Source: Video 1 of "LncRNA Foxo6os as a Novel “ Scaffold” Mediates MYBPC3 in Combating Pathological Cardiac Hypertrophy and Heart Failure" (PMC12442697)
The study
The authors raise or lower the long noncoding RNA Foxo6os in mice with a surgically narrowed aorta and in cultured heart muscle cells, and test what it does in cardiac hypertrophy, contraction and calcium handling. In culture, hypertrophy is modelled with angiotensin II (Ang II, 10 nM, 48 h).

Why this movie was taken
It belongs to a pair (Videos 1 and 2) comparing calcium signals in primary cardiomyocytes from 1-day-old C57BL/6J mice with and without Ang II. The file has no treatment label; Video 1 is probably the untreated (PBS) control, but this is not certain. Cells were loaded with Rhod-2 AM (orange, brighter when calcium rises; the methods call it a mitochondrial calcium probe) and imaged on a Cytation C10 confocal microscope. Single panel, 50 frames. The methods describe recordings of about 10 s during beating; the frame interval is not given and no clock is printed. Scale bar 200 µm.

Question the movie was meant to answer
How does the calcium signal in these cardiomyocytes behave over a few seconds, and does it differ between culture conditions?

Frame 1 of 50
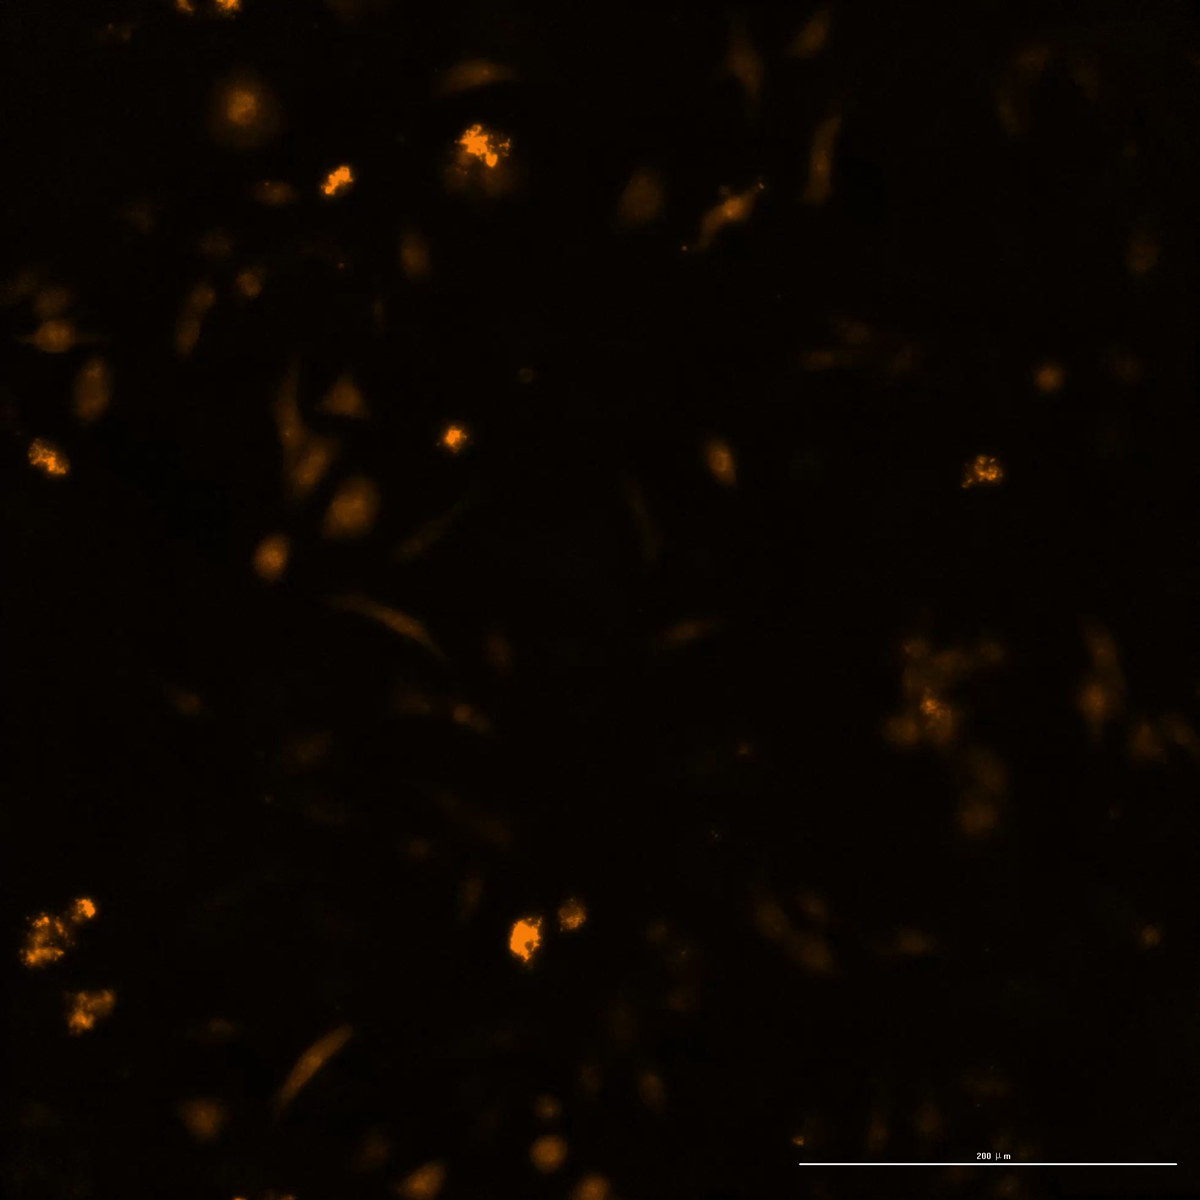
Newborn mouse cardiomyocytes in culture can beat on their own. With each action potential, calcium enters through L-type channels and triggers further release from the sarcoplasmic reticulum through ryanodine receptors. Troponin binds this calcium and the cell shortens, then SERCA and the sodium-calcium exchanger clear it so the cell can relax. Mitochondria take up some of it through the uniporter, which helps match ATP supply to work. Rhod-2 AM is positively charged and tends to collect in mitochondria, but it often also stays in the cytosol, so its signal can mix both pools. The recording will test whether that signal rises and falls with beating, and its partner video whether Ang II, a hypertrophic stimulus, alters it.

Here the cells lie sparsely, singly or in small clusters, so many probably lack the gap-junction contacts that would synchronise them. Most are spindle-shaped, triangular or rounded, with a dim, diffuse Rhod-2 signal that does not resolve mitochondria; some could be fibroblasts. A few compact, granular bodies are far brighter, probably dying, calcium-overloaded cells or debris that trapped dye. Uneven loading and focus also affect brightness, so one frame cannot show which cells are at rest or in mid-transient.

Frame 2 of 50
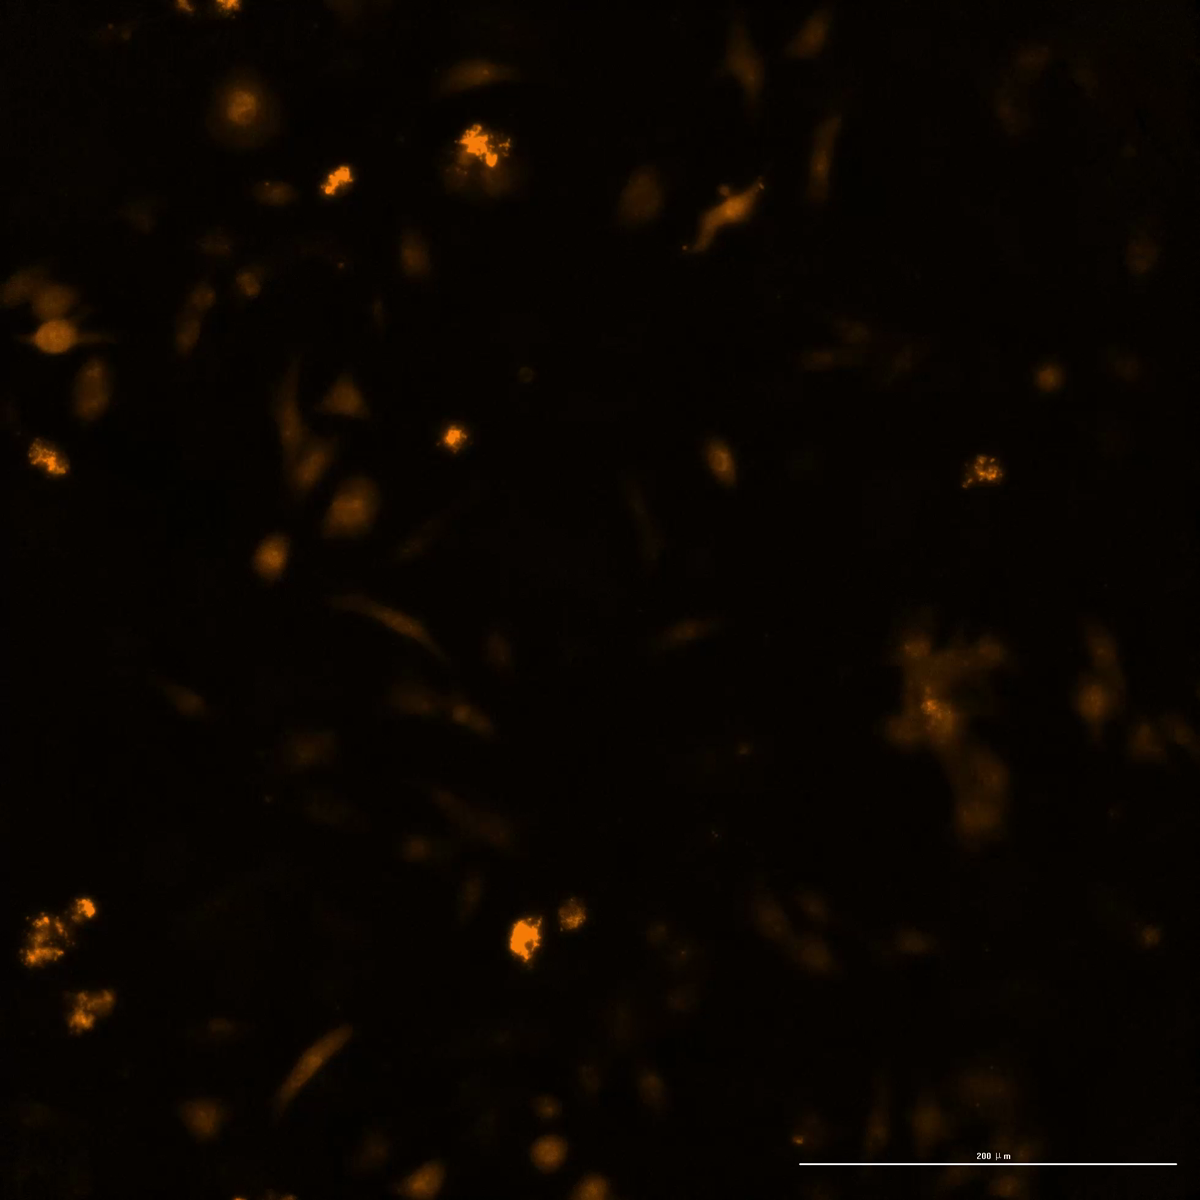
A subset of the cells has entered a calcium transient, probably as an action potential opened L-type channels and triggered sarcoplasmic reticulum release. Rhod-2 brightens within one frame in the left-edge cluster, the branched cell near the top, the large group on the right, and several faint cells below centre and near the scale bar. The signal fills whole cell bodies smoothly, revealing extensions that were almost invisible at rest. That even, rapid rise suggests a substantial cytosolic contribution, though mitochondria are not resolved.

Because cells in separate places rise in the same interval, my earlier emphasis on missing contacts may be too strong: thin or poorly loaded cells could link them electrically, although independent firing could coincide. One thin spindle near the centre dims instead, perhaps as its own transient ends. Many rounded and spindle cells barely change, so they may be quiescent myocytes or fibroblasts. The granular bodies also stay constant, consistent with dying cells or trapped dye.

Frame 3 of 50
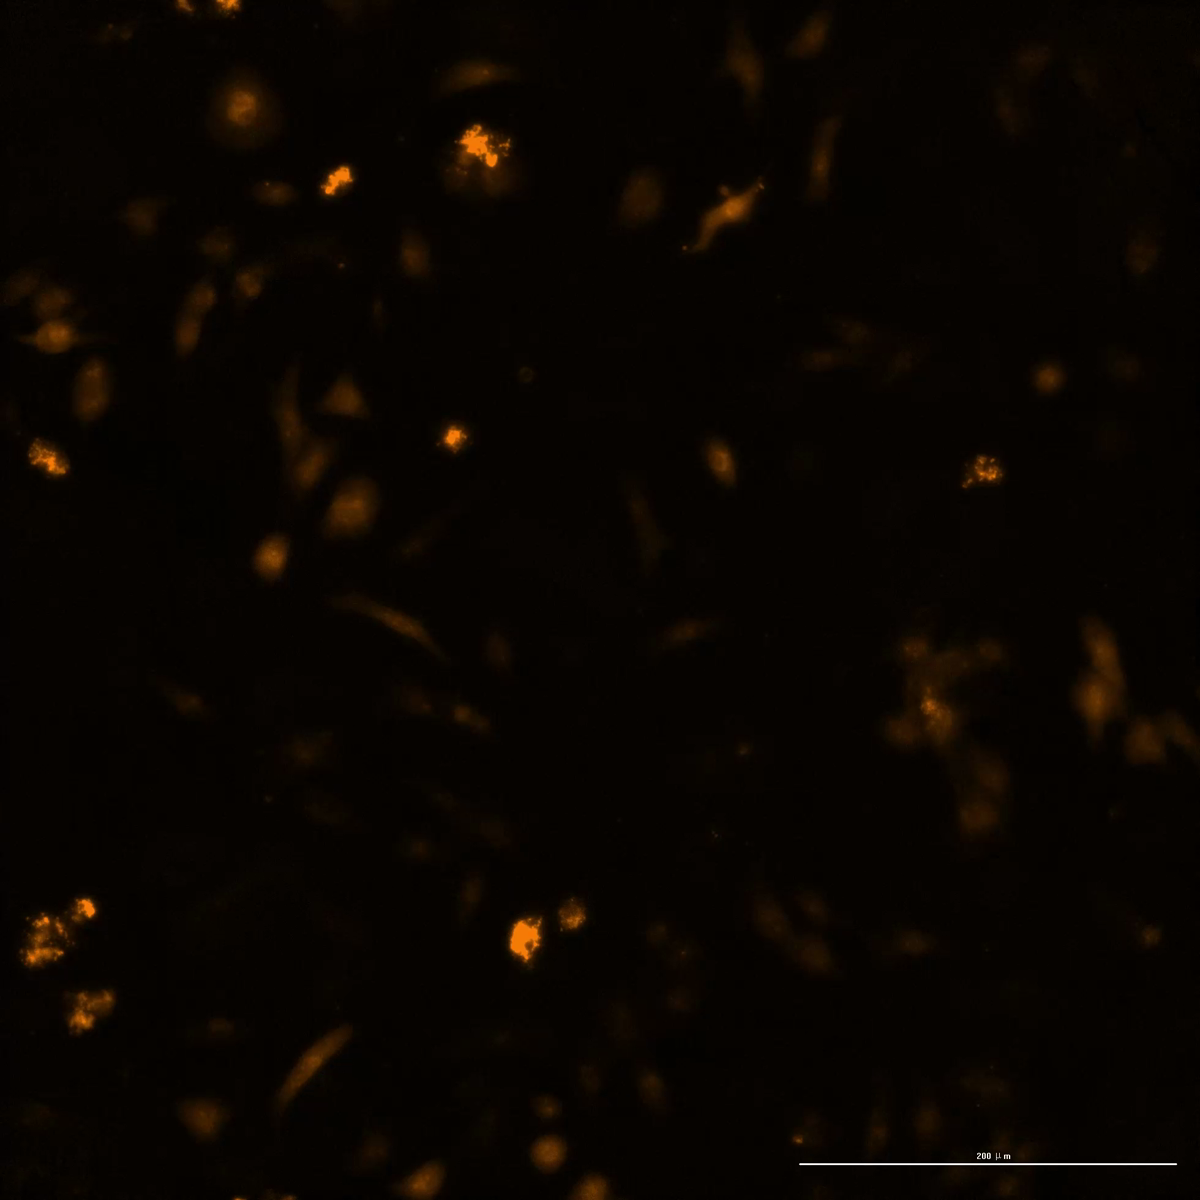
The cells that fired in the last frame are now clearing their calcium, probably mainly through SERCA with help from the sodium-calcium exchanger, while a second set fires. Rhod-2 falls in the left-edge cluster, the large branching group on the right, and the faint cells below centre and near the scale bar. If the 50 frames span about 10 s, that fall takes roughly 0.2 s, which favours a strong cytosolic component; in adult rat myocytes, directly loaded Rhod-2 reports large, fast cytosolic transients, while mitochondrial ones are smaller and slower (PMC8818789). The branched cell near the top is an exception and stays bright, so its clearance may be slower.

Meanwhile the far-right cluster brightens, as do an elongated pair and a faint cell at upper left. A second thin spindle, nearer the centre than the one that dimmed, brightens too. The far-right cells rise together while the large group only tens of micrometres away falls, so cells in contact are probably coupled by gap junctions, but the clusters keep separate timing. This weakens my suggestion of field-wide electrical links. Many spindle and rounded cells remain steady.

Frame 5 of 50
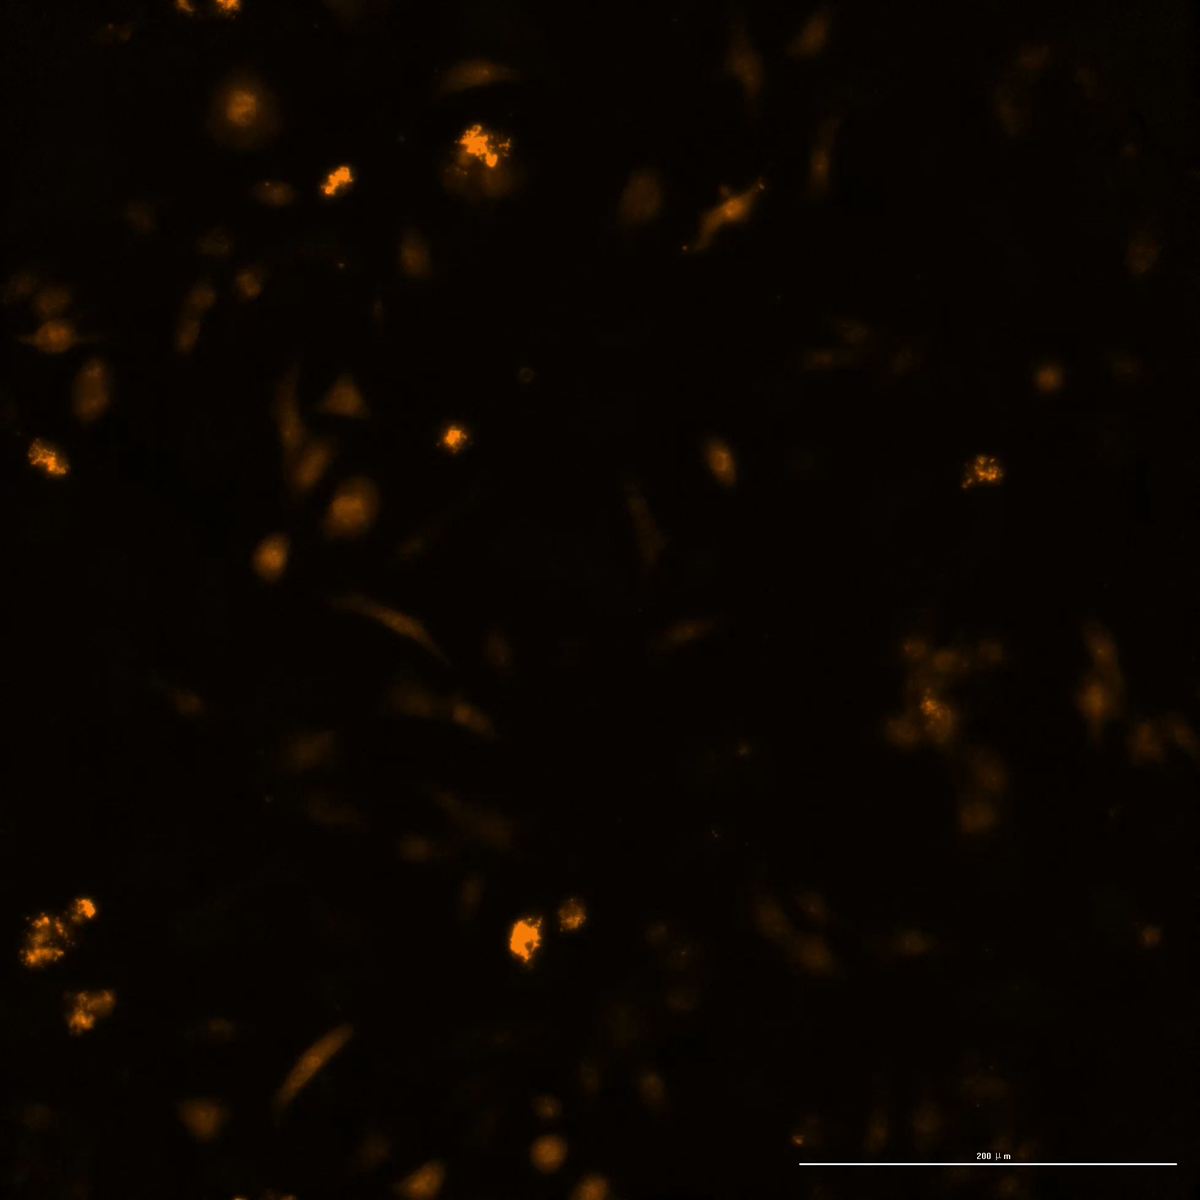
Separate groups of cardiomyocytes keep firing on their own schedules. The faint cells below the centre, which fired in frame 2 and had cleared by frame 3, rise together again in frame 5. That gives a beat about every three frames, roughly 0.6 s if the recording lasts 10 s. The left-edge cluster and the large right-hand group, which fired with them before, do not refire, so that shared timing was probably coincidence between independent pacemakers.

Between these beats, a touching spindle and oval cell left of centre flash together in frame 4, along with a thin cell nearby, and are back near baseline one frame later. This supports local coupling and fast calcium removal. The far-right cluster and the elongated pair at upper left also relax. The thin central spindle dims and recovers again, so it probably beats about every two frames, close to the sampling limit; peaks may be missed and amplitudes underestimated.

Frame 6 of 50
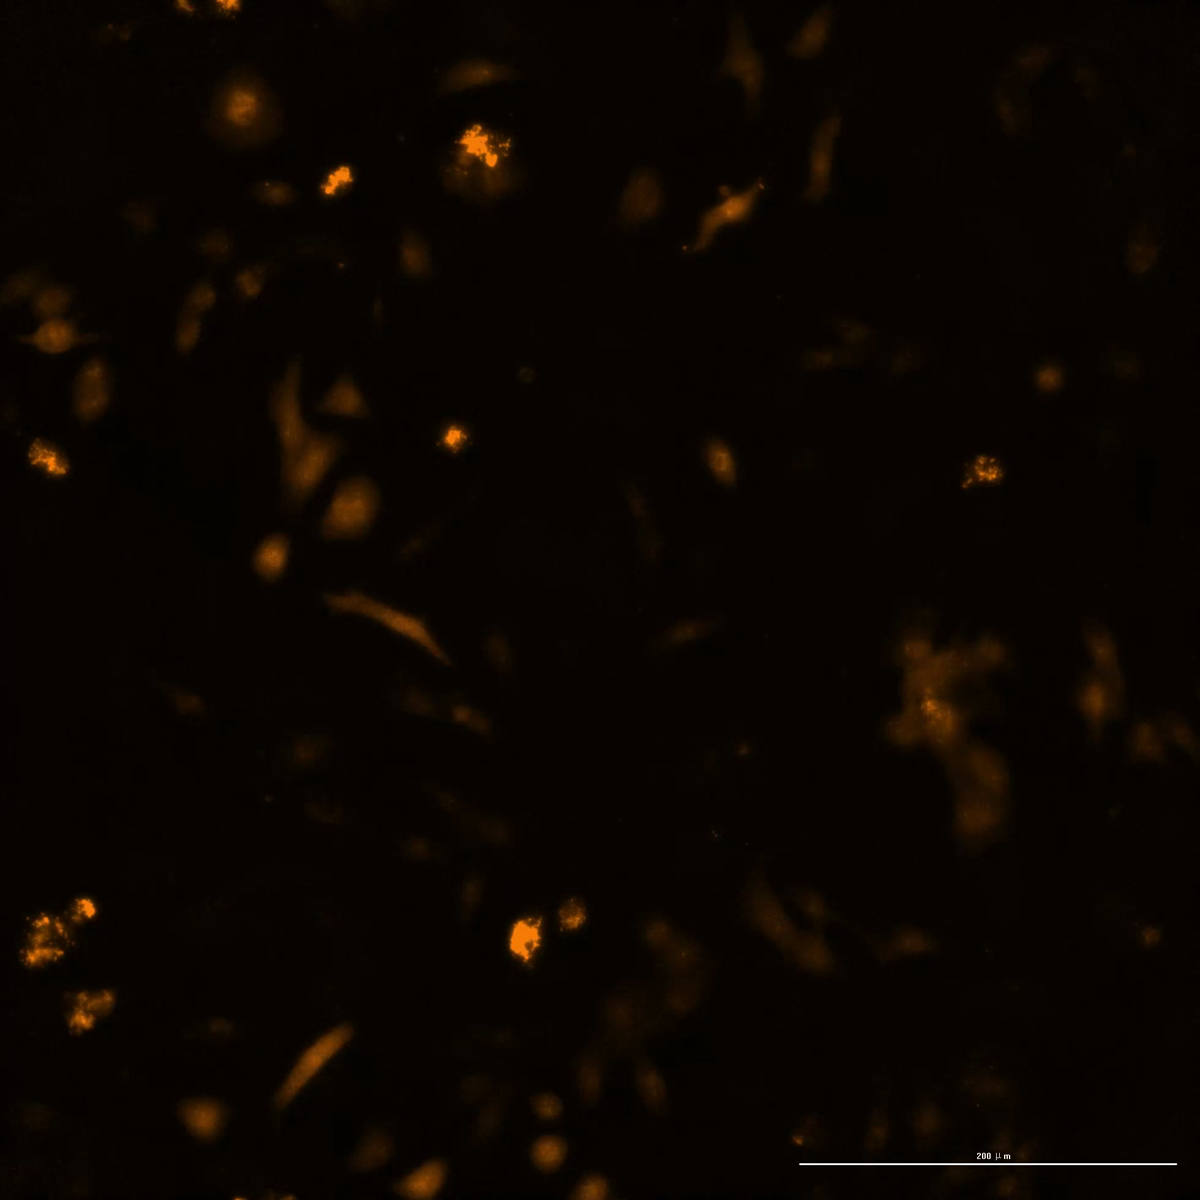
The large right-hand group fires again, four frames after its frame 2 transient, or about 0.8 s if the recording lasts 10 s. The faint cells below centre fired with it then but are now clearing calcium while it rises, which supports separate pacemakers with different rates. Rhod-2 brightens across the whole group, about 130 µm long, within one frame. Calcium waves passed from cell to cell are usually too slow for that, so an action potential spreading through gap junctions probably triggers sarcoplasmic reticulum release in each cell.

A chain of cells along the lower part of the culture, from the bright spindle and rounded cells at lower left to the faint strand toward lower centre, also flashes together for the first time, over roughly 300 µm. Thin, poorly loaded cells may link them electrically. The touching spindle and oval cell left of centre flash again, two frames after frame 4, so their coupling repeats. A long spindle below them nearly triples its Rhod-2 signal in one frame, and cells near the top rise less. The thin central spindle dims on its two-frame schedule.

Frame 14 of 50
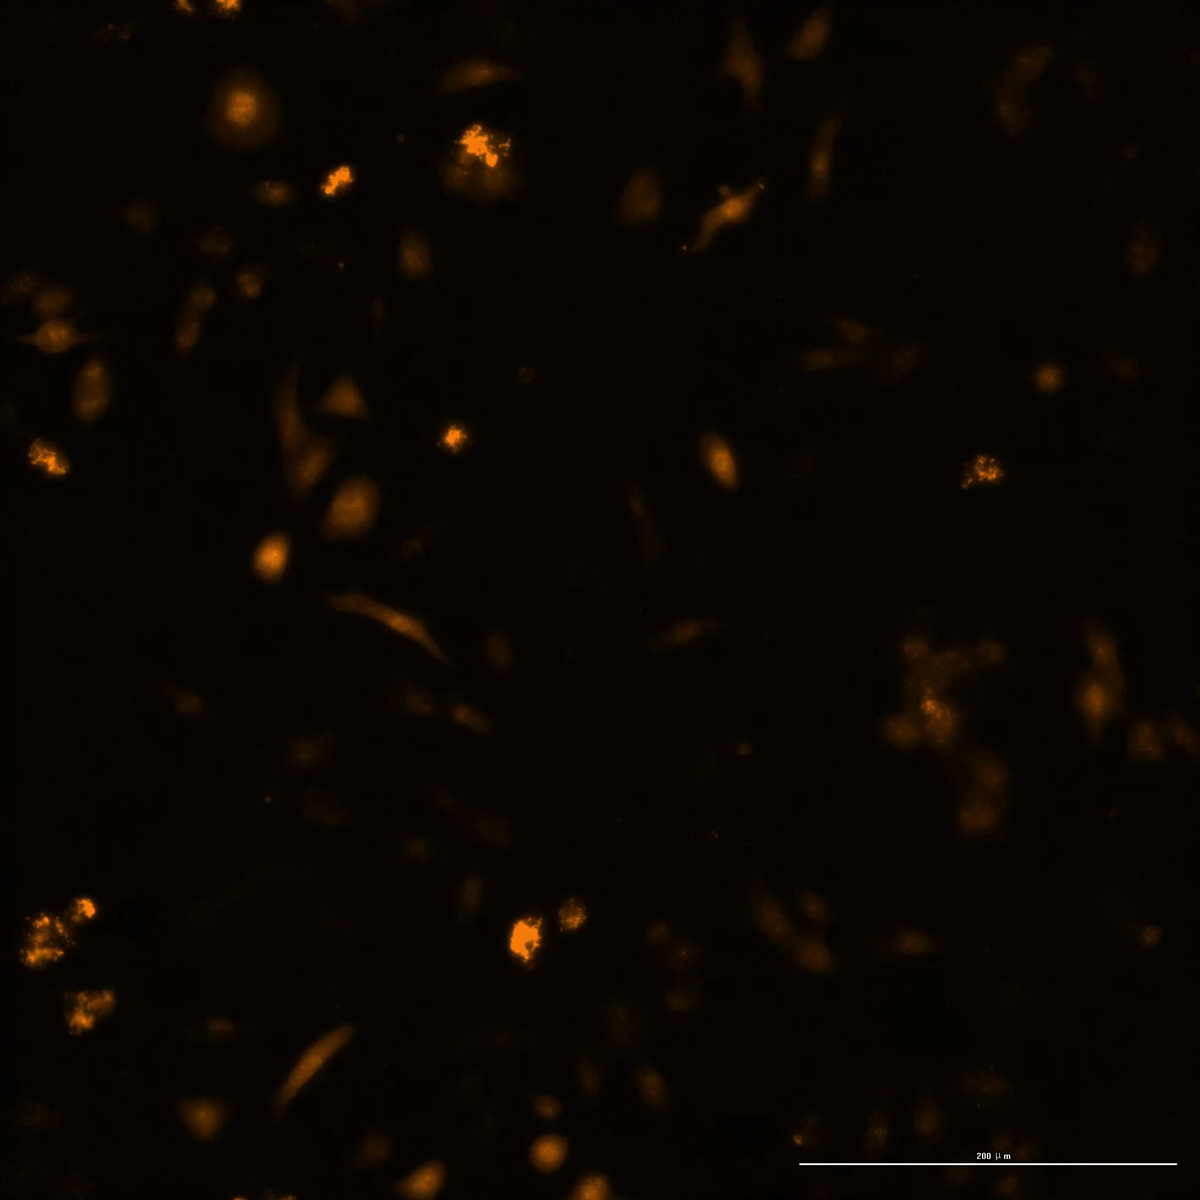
The cultured myocytes keep beating while their resting Rhod-2 signal climbs. In a typical cell it is now about a fifth higher than in frame 1, whereas the granular bodies stay constant, so brighter illumination is unlikely; calcium may be accumulating, or the dye may be changing. The large right-hand group fires again at frame 10, four frames after its last beat, but is still dim at frame 14, so its period may be slightly longer than four frames. The coupled spindle and oval cell left of centre peak at frames 8 and 12, so their intervals have lengthened from two frames to four. The lower chain fires together again at frame 11.

Some cells do not return to rest. The long spindle has kept nearly twice its starting signal since its flash at frame 6. An isolated oval cell right of centre brightens throughout at frame 13 and loses only part of that rise by 14. The rounded cell below the coupled pair, brightening slowly since frame 1, jumps by about a quarter within one frame at 14. A fast rise followed by incomplete recovery could reflect sustained entry, weak SERCA clearance or calcium held in mitochondria.

